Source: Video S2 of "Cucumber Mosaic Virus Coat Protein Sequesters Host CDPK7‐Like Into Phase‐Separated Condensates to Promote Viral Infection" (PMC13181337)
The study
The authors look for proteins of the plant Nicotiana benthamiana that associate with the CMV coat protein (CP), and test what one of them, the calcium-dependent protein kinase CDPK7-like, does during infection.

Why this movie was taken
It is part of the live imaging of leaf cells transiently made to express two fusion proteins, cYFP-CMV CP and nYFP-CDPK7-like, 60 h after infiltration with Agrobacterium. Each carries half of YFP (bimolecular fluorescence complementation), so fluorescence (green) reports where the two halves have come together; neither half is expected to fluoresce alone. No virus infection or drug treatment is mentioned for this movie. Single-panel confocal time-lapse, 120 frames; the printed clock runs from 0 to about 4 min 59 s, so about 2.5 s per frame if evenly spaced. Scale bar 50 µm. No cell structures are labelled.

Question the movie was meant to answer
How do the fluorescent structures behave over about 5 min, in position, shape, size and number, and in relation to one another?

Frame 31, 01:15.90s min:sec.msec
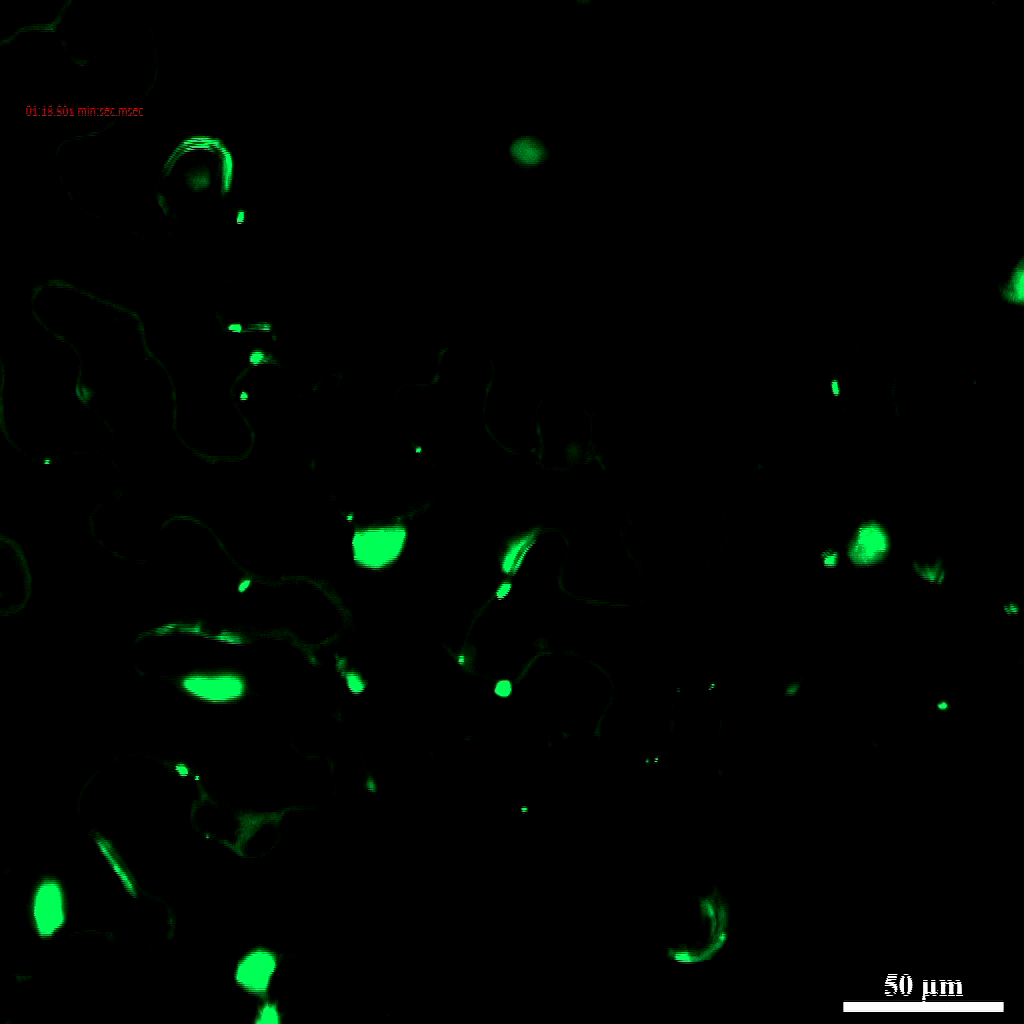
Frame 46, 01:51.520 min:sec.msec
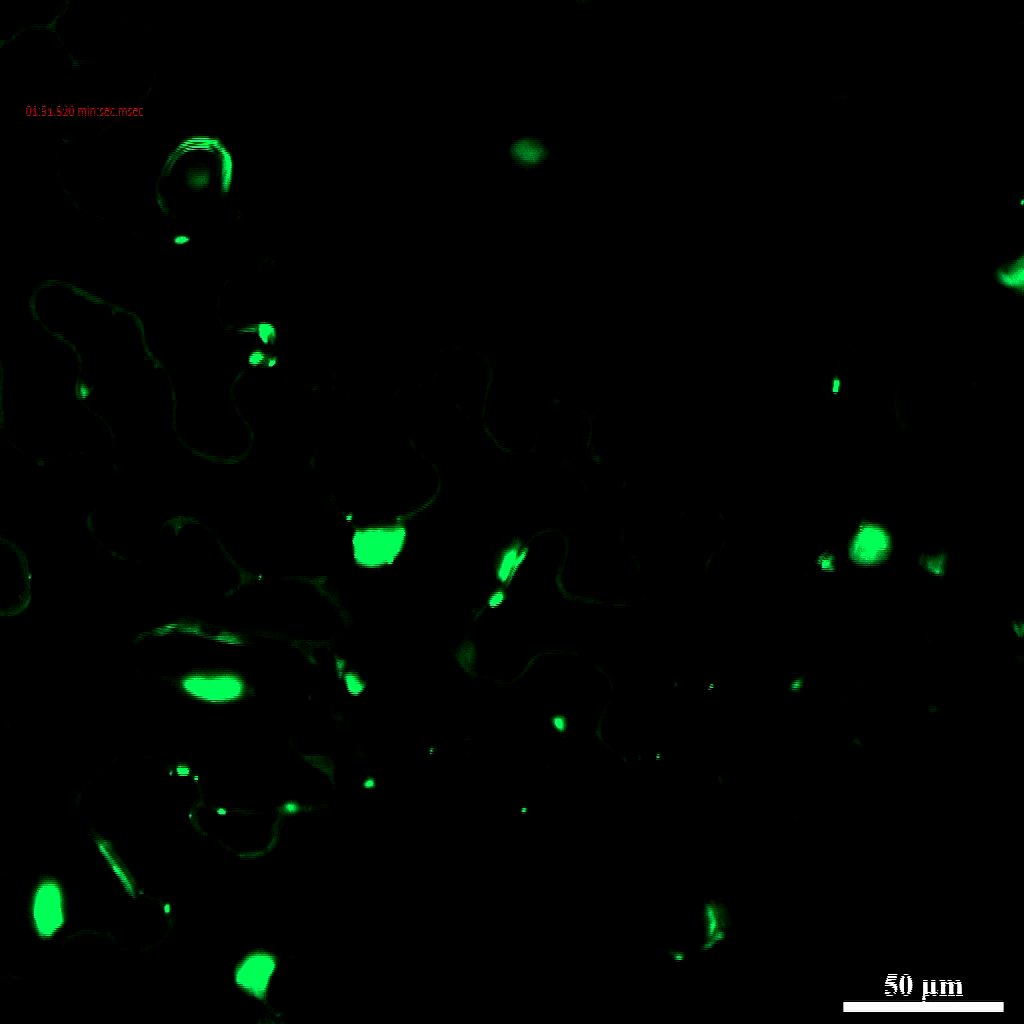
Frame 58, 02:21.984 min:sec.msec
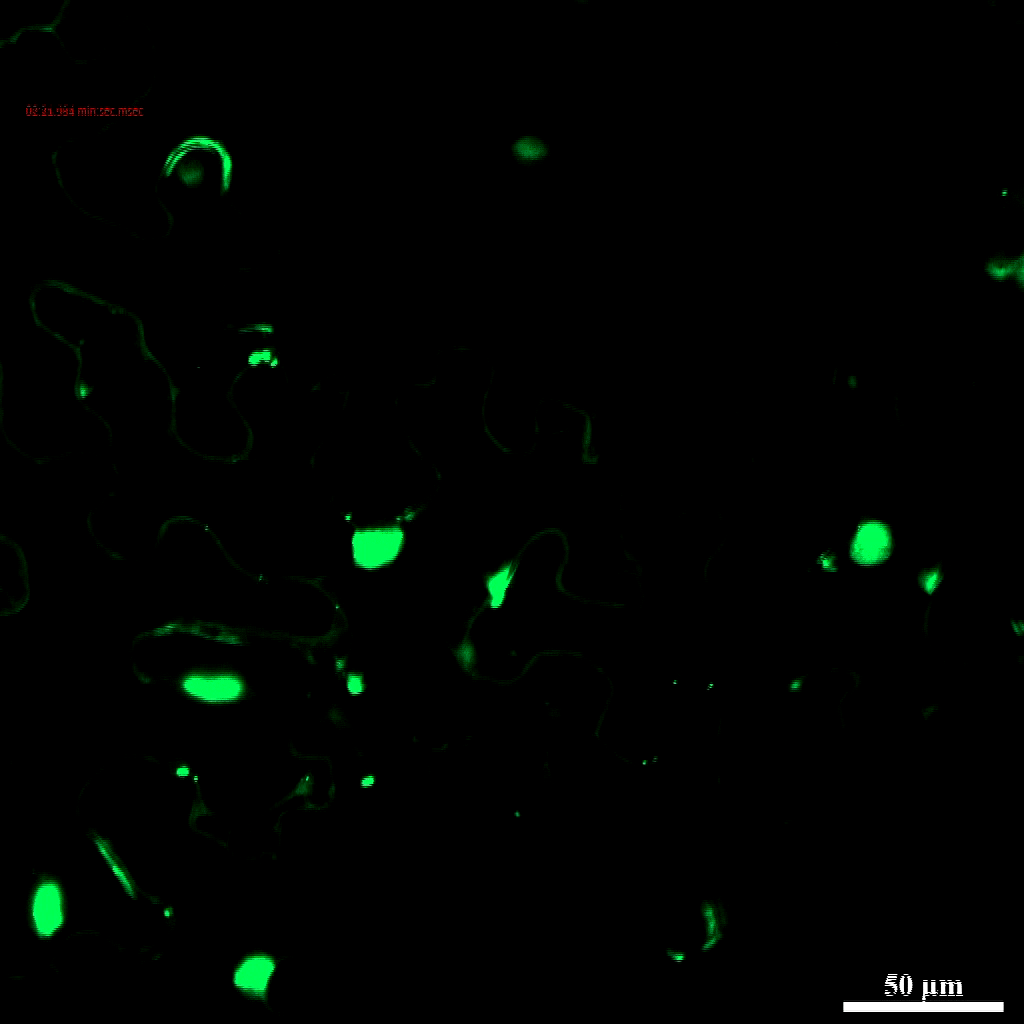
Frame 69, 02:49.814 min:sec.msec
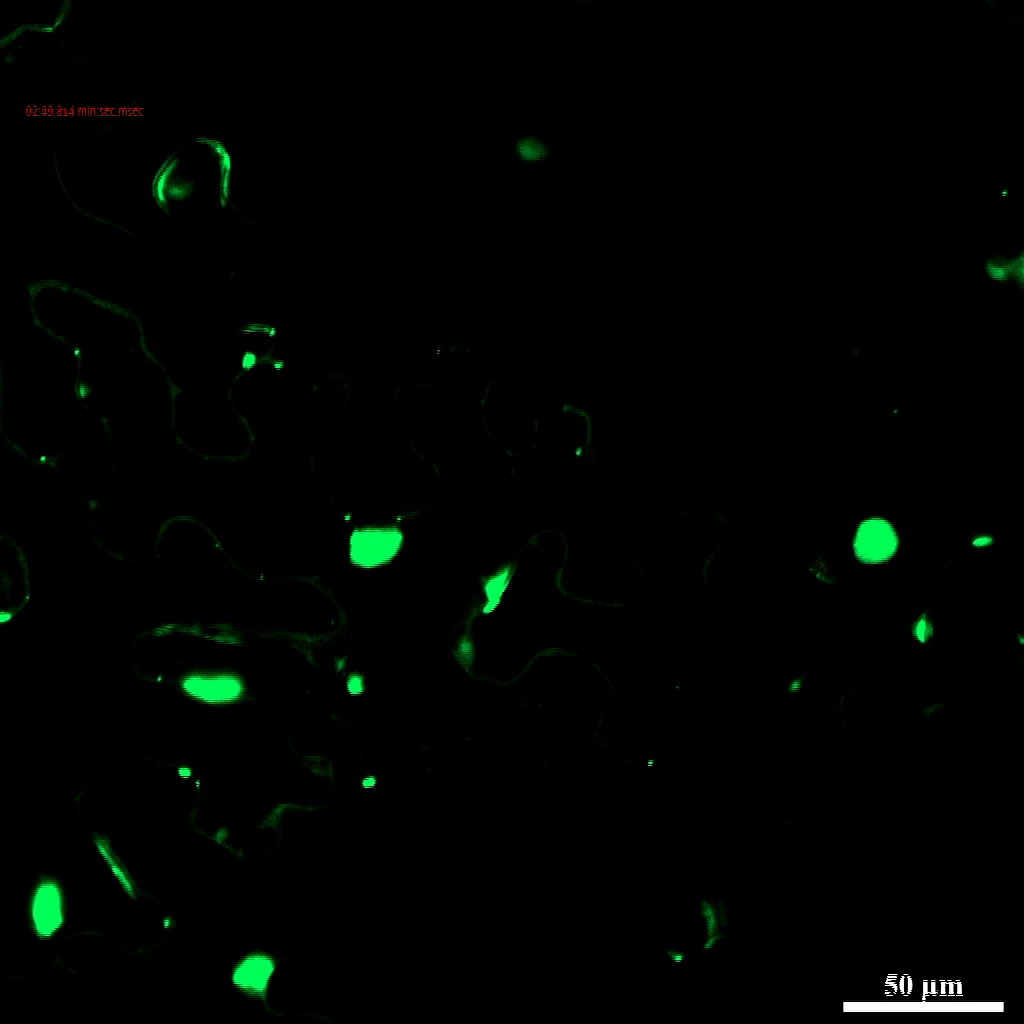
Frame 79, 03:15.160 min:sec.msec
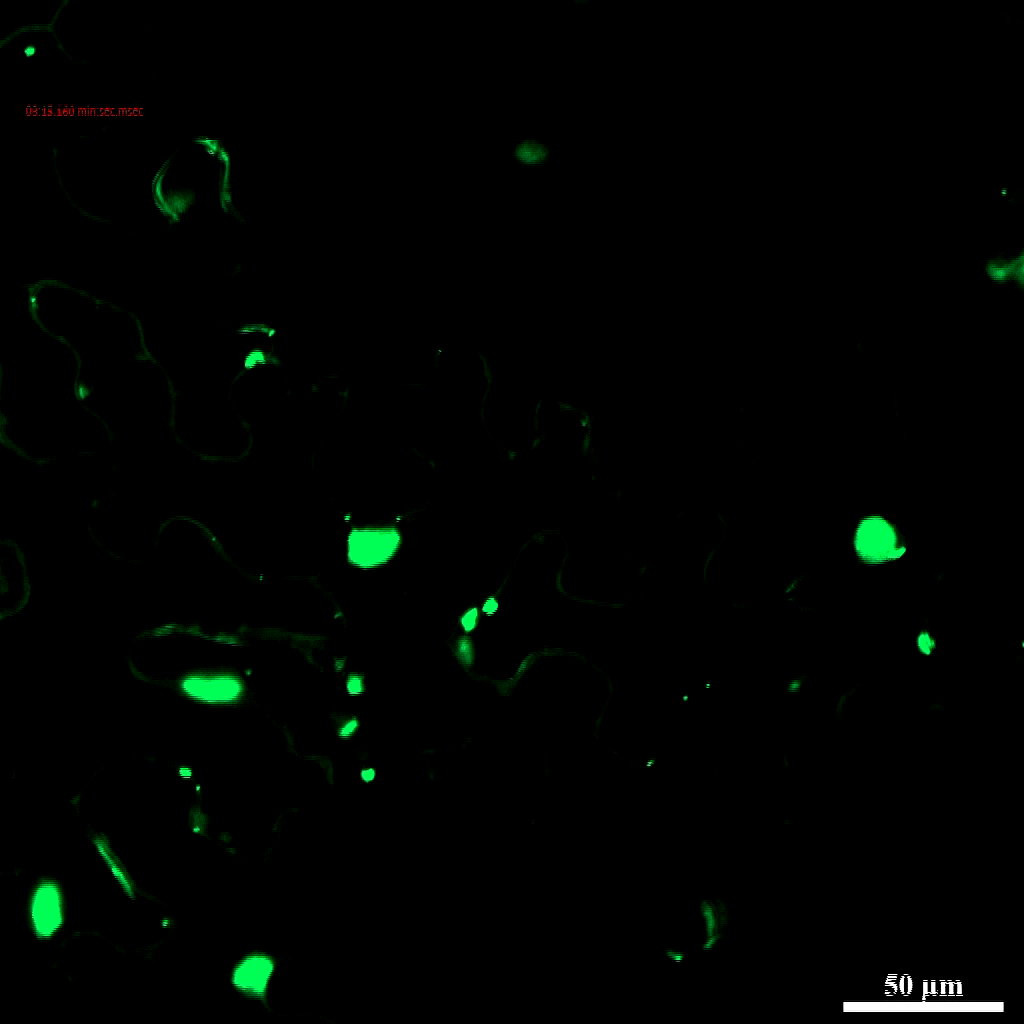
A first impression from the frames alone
In three separate regions, extended CP-CDPK7-like signal gives way to compact bodies over 5 min. Seen: the lower-left sheet (frames 28-38) becomes a rim, then patches (to about 72), then several compact bodies (89-120). The central strand thickens from about frame 11 and is a compact mass by 75. The upper-left ring opens and a saturated body sits on its left side by 113-120. The notes treat these separately and mostly as streaming; together they suggest a slow field-wide trend. Inference: condensate coarsening, retraction of labelled cytoplasm into pockets, or a response to repeated laser exposure. A counterexample is the lower-right crescent, which stays extended and dims, so the trend is not universal.

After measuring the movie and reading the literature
Bright bodies move; no field-wide clumping trend shown
In this plant leaf movie, three areas do show more compact bright bodies late on, but each got there differently, and the share of spread-out signal across the field does not fall steadily over five minutes, although small bright objects do become fewer.

What cannot be tested here comes first: there is no actin or myosin inhibitor, free cytosolic marker, z-stack or low-dose control, and bright bodies are saturated. The cause of any change is therefore inferred.

The first reader saw three places where spread-out CP-CDPK7-like signal gave way to compact bodies, and proposed a slow field-wide trend. Late compact bodies are present in all three, but the histories differ.

In the lower left, the pale sheet flows in after frame 10, thins by 80, and similar patches return at 104-113. Of the five compact bodies there at frame 96, two were already in place by frame 27, one arrived in a tracked run, and two appeared in place. One of these two replaced a pale patch between frames 86 and 87 while total signal jumped; that suits arrival in the optical plane but does not exclude local formation.

The tracked arrivals are clear. Body A crosses from near the central mass in frames 72-74. Body B pinches off that mass at 82-83, follows, and touches A at 86. The six positions lie within 0.5 um of one line, at 4.0-5.8 um/s. By 89 the joined body is two again. Automatic linking finds three straight runs in Video S1, not checked by eye.

The central mass is compact at 74-78 but then divides. Its bright area goes up, down and up. The ring contains a pale disk from frame 1 that comes to lie at the left wall; bright area rises, collapses and rises. On its left side at 104-120, extended area falls as bright area grows, the best case for the reader, although the same spot had brightened and relapsed at 96-100.

Across the field, the extended share is 0.65-0.69; 8 of 27 tiles become more compact and 9 more extended. S1 splits 6 and 6. My tile test responds only weakly to a synthetic 40% loss. Two results speak for the reader: small bright objects fall from 36.5 to 26.6 per frame at equal summed area, and object number falls in S1 too. Mild coarsening therefore remains possible; bleaching, focus and merging could do the same.

The paper uses this movie for fusion of another body and reads fission and fusion as liquid-like. Carriage of inert protein bodies in N. benthamiana, slowed by myosin inhibition, is known. What remains is a modest caution from one sequence: contact and separation can follow fast directed movement, so an actin or myosin control would help before reading it as droplet behaviour.

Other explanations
(1) Slow coarsening of condensates across the field: about 15%. For: object number falls in S2 and in S1. Against: extended share flat, tiles split evenly, object size dips mid-movie, regions reverse. Loss from the plane, bleaching and merging are not separated.
(2) Local formation or absorption from extended signal, at the ring and 2 of 5 lower-left bodies: about 25% for at least one (can coexist with the main account). For: pale patch then saturated body; ring area exchange. Against: ROI sum jumps rather than being conserved at 86-87; ring rise at 96 reversed by 100; left sum falls 117,000->84,000 from 110 to 120.
(3) Laser-exposure response: about 5%; no shared one-way change, but no low-dose control.
(4) Drift or focus as the main cause: about 8%. For: pale disk turning bright, bodies brightening in place. Against: static bodies keep sharpness.
(5) General retraction of cytoplasm into pockets: about 7%. For: extended area down 8%. Against: S1 extended area flat, 34,018->34,239.

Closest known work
Nearest: PMC4591342 (opened): inert mCherry-muNS inclusion bodies (0.4-2.1 um) in N. benthamiana move like Golgi and mitochondria, means 0.6-1.5 um/s across these classes, slowed by myosin dominant negatives. Same: protein bodies carried in this plant. Different: here bodies are about 6 um across (274 px, saturated) and two selected runs reach 4-6 um/s. Left as new: only that CMV CP-CDPK7-like bodies do this, with two runs on one line ending in contact.
PMC4419519 (opened): TYLCV V2 aggregates need actin and microtubules for number and size; other virus, no tracking.
PMC13181337 (source, opened): fission and fusion of the same bodies.
PMC12366689, PMC5824935: abstracts only, related by topic.

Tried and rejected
Withdrawn from my first draft: 'most compact bodies arrive from outside'. Back-tracing gave 1 of 5. Tile test with a synthetic positive control: weak. Automatic fast-step linking: 67 single steps in S2 and 34 in S1, many produced when touching bodies merge or split (for example frames 11 and 16), so only straight runs of isolated bodies are used. First ring crop and ROI missed the top and were redone (then 8, 17). A pale-disk focus proxy was off target (zeros) and discarded. The ring 'disk' peak search in a check locked onto the rim in many frames, so disk movement rests on images. Lower-right crescent: bright area falls to about frame 67-85 and partly returns by 115, so it is not one-way.

